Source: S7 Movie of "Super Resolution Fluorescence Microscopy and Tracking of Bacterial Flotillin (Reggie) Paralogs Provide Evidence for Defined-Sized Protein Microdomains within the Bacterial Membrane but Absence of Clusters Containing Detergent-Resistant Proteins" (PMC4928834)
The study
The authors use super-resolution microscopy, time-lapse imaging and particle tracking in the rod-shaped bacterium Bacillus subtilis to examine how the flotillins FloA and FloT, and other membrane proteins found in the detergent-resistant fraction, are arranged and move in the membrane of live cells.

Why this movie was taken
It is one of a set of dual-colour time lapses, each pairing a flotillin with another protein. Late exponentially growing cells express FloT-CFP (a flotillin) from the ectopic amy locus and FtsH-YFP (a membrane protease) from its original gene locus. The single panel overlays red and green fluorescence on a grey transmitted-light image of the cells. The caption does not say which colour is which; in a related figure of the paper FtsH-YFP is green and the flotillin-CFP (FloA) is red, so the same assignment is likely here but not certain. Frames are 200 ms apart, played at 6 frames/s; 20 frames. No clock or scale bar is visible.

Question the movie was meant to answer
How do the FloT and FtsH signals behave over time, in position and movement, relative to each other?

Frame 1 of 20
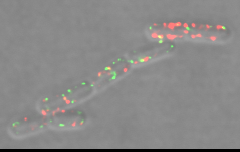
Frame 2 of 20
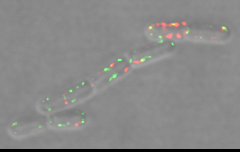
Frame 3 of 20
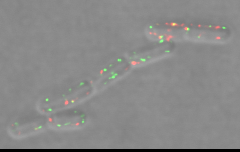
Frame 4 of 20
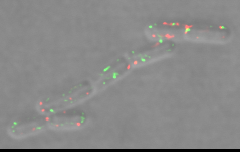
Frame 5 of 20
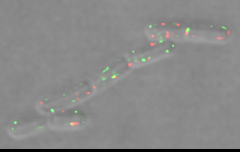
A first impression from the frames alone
FtsH stands almost continuously at both lateral cell-cell contacts. Seen: an FtsH focus lies at or within a focus width of the first contact in nearly every frame (faint in 9 and 19, shifted along the contact in 7-10 and 20). Another lies at the second contact in most frames from 2 to 18. FloT meets them only now and then. The notes mention the first contact once, as a brief overlap. Known: FtsH is a membrane protease with no established role at contacts between touching cells. Inference: contact, local wall stress or crowding might slow FtsH there. Summed blur from two adjacent membranes, or a site near mid-cell of the bright cell, could give the same picture.

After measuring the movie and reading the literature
Membrane-protease spots at touching cells: no clear excess
Spots of the membrane protease FtsH do sit for most of a 20-frame (about 4 s) movie at both places where bacteria touch side to side, but equally lasting spots sit on untouched flanks, poles and a division site, and two contacts are too few to show that touching matters.

The test that would settle this, many contacts with only one partner labelled, cannot be run on this movie, and no other FtsH movie has a side contact. What follows rests on one field and two contacts.

FtsH, a membrane protease, appears as green spots along the cell outline; the figure for the same strain pair labels it green. The first reader saw such spots almost continuously at two lateral contacts. That is right. At the first contact each cell has its own spot, in 18 and 17 of 20 frames, and at least one is present in 19. At the second, the chain cell has a spot in 19 of 20, while the facing membrane is mostly empty.

Lasting spots are, however, common in this field. Eight of the eleven most persistent sites are away from lateral contacts, and all eight outlined compartments have at least one. Two free flanks and two poles show signal in 20 of 20 frames. Mean occupancy at contacts does not significantly exceed that found when each cell's profile is rotated round its outline (p = 0.22-0.63), although the method finds the septum (p = 0.0002). Contact spots also do not move less: 0.93 px per frame against 0.88 px at other lasting sites (p = 0.69). The facing spots at the first contact brighten independently, and the bright cell's flank further along is nearly empty.

Some numbers lean the other way. Three of eleven lasting sites fall in about a tenth of the outline, and tests built for persistence give p = 0.13-0.20, or 0.07-0.10 if the empty membrane is left out after the fact. Power is only 0.43 for an added occupancy of 0.2 and 0.95 for 0.4. A large effect is therefore excluded, a modest one is not.

FloT was under-described: it lies near the upper spot of the first contact in 16 of 20 frames, but near the second contact in 1 of 20.

The paper already plots many slow FtsH tracks (Fig 7) and reports FtsH at division sites. The passages I read do not mention lateral contacts. Searches found no report of FtsH there; the nearest contact-related case opened, LytB near nanotube penetration sites, concerns another protein.

Seen: lasting FtsH spots at both contacts and at more places elsewhere. Inferred: coincidence, about 70% likely. Untested: cause, including contact-induced slowing (about 8%), division or pole sites, and whether each spot is one assembly or several visitors.

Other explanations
1. Contact-induced slowing or recruitment, about 8%. For: 2 of 2 contacts occupied, weak lean in persistence tests. Against: no significant excess, equal step size to free sites, uncorrelated facing foci, empty rest of contact.
2. Nascent division or pole-related sites, about 12%. For: both proteins are frequent at division sites. Against: the bright-cell focus is 10-12 px from the pole of a cell about 38 px long, and the contact-2 focus lies between the pole and a fluorescent cross-line near x 63-66. Untested, since no division marker is imaged.
3. Summed blur from two membranes as the main cause, about 9%. For: a box across contact 1 gives 1166 against 800 and 756 centred on each membrane. Against: two foci resolve, and contact 2 is mostly one membrane.
4. Drift or repeated frames, about 1%: frames differ and the outline stays sharp in the median.

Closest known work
PMC4928834 (source, opened): nearest. Same strain pair and movie; FtsH foci, slow diffusion, division-site localization. Left over: where persistent foci lie relative to lateral contacts, for which this movie shows no significant effect.
PMC7176660 (opened, passages): B. subtilis wall hydrolase LytB localizes on neighbouring cells near nanotube penetration sites. Contact-related localization in the same species, but another protein and structure; no passage on FtsH returned.
PMC7231995 (queried, no match for localiz, septum, foci, microscopy): its abstract reports FtsH-YqgP interaction in B. subtilis.
PMC7532143 and PMC4949578 (abstract openings only, not opened): nanotubes from dying cells; FtsH localization in cyanobacteria.
Searches in checks found no paper on FtsH at lateral contacts.

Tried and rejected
An automatic skeleton bridged touching cells; its percentile ranks are not used, and eight hand-drawn outlines replaced it. Contact cutoffs 5, 6 and 8 px; for mean occupancy two radii and two thresholds were tabulated, while the rotation test used radius 2.5 px and threshold 30 only. FloT at side contacts came nearer to an excess than FtsH (rotation p 0.06-0.20), probably because of the FloT-rich bright cell; not claimed. Contact 1 alone gives p = 0.13, contact 2 alone 0.48. No correction for the several tests was made; none reached 0.05 for FtsH at contacts.

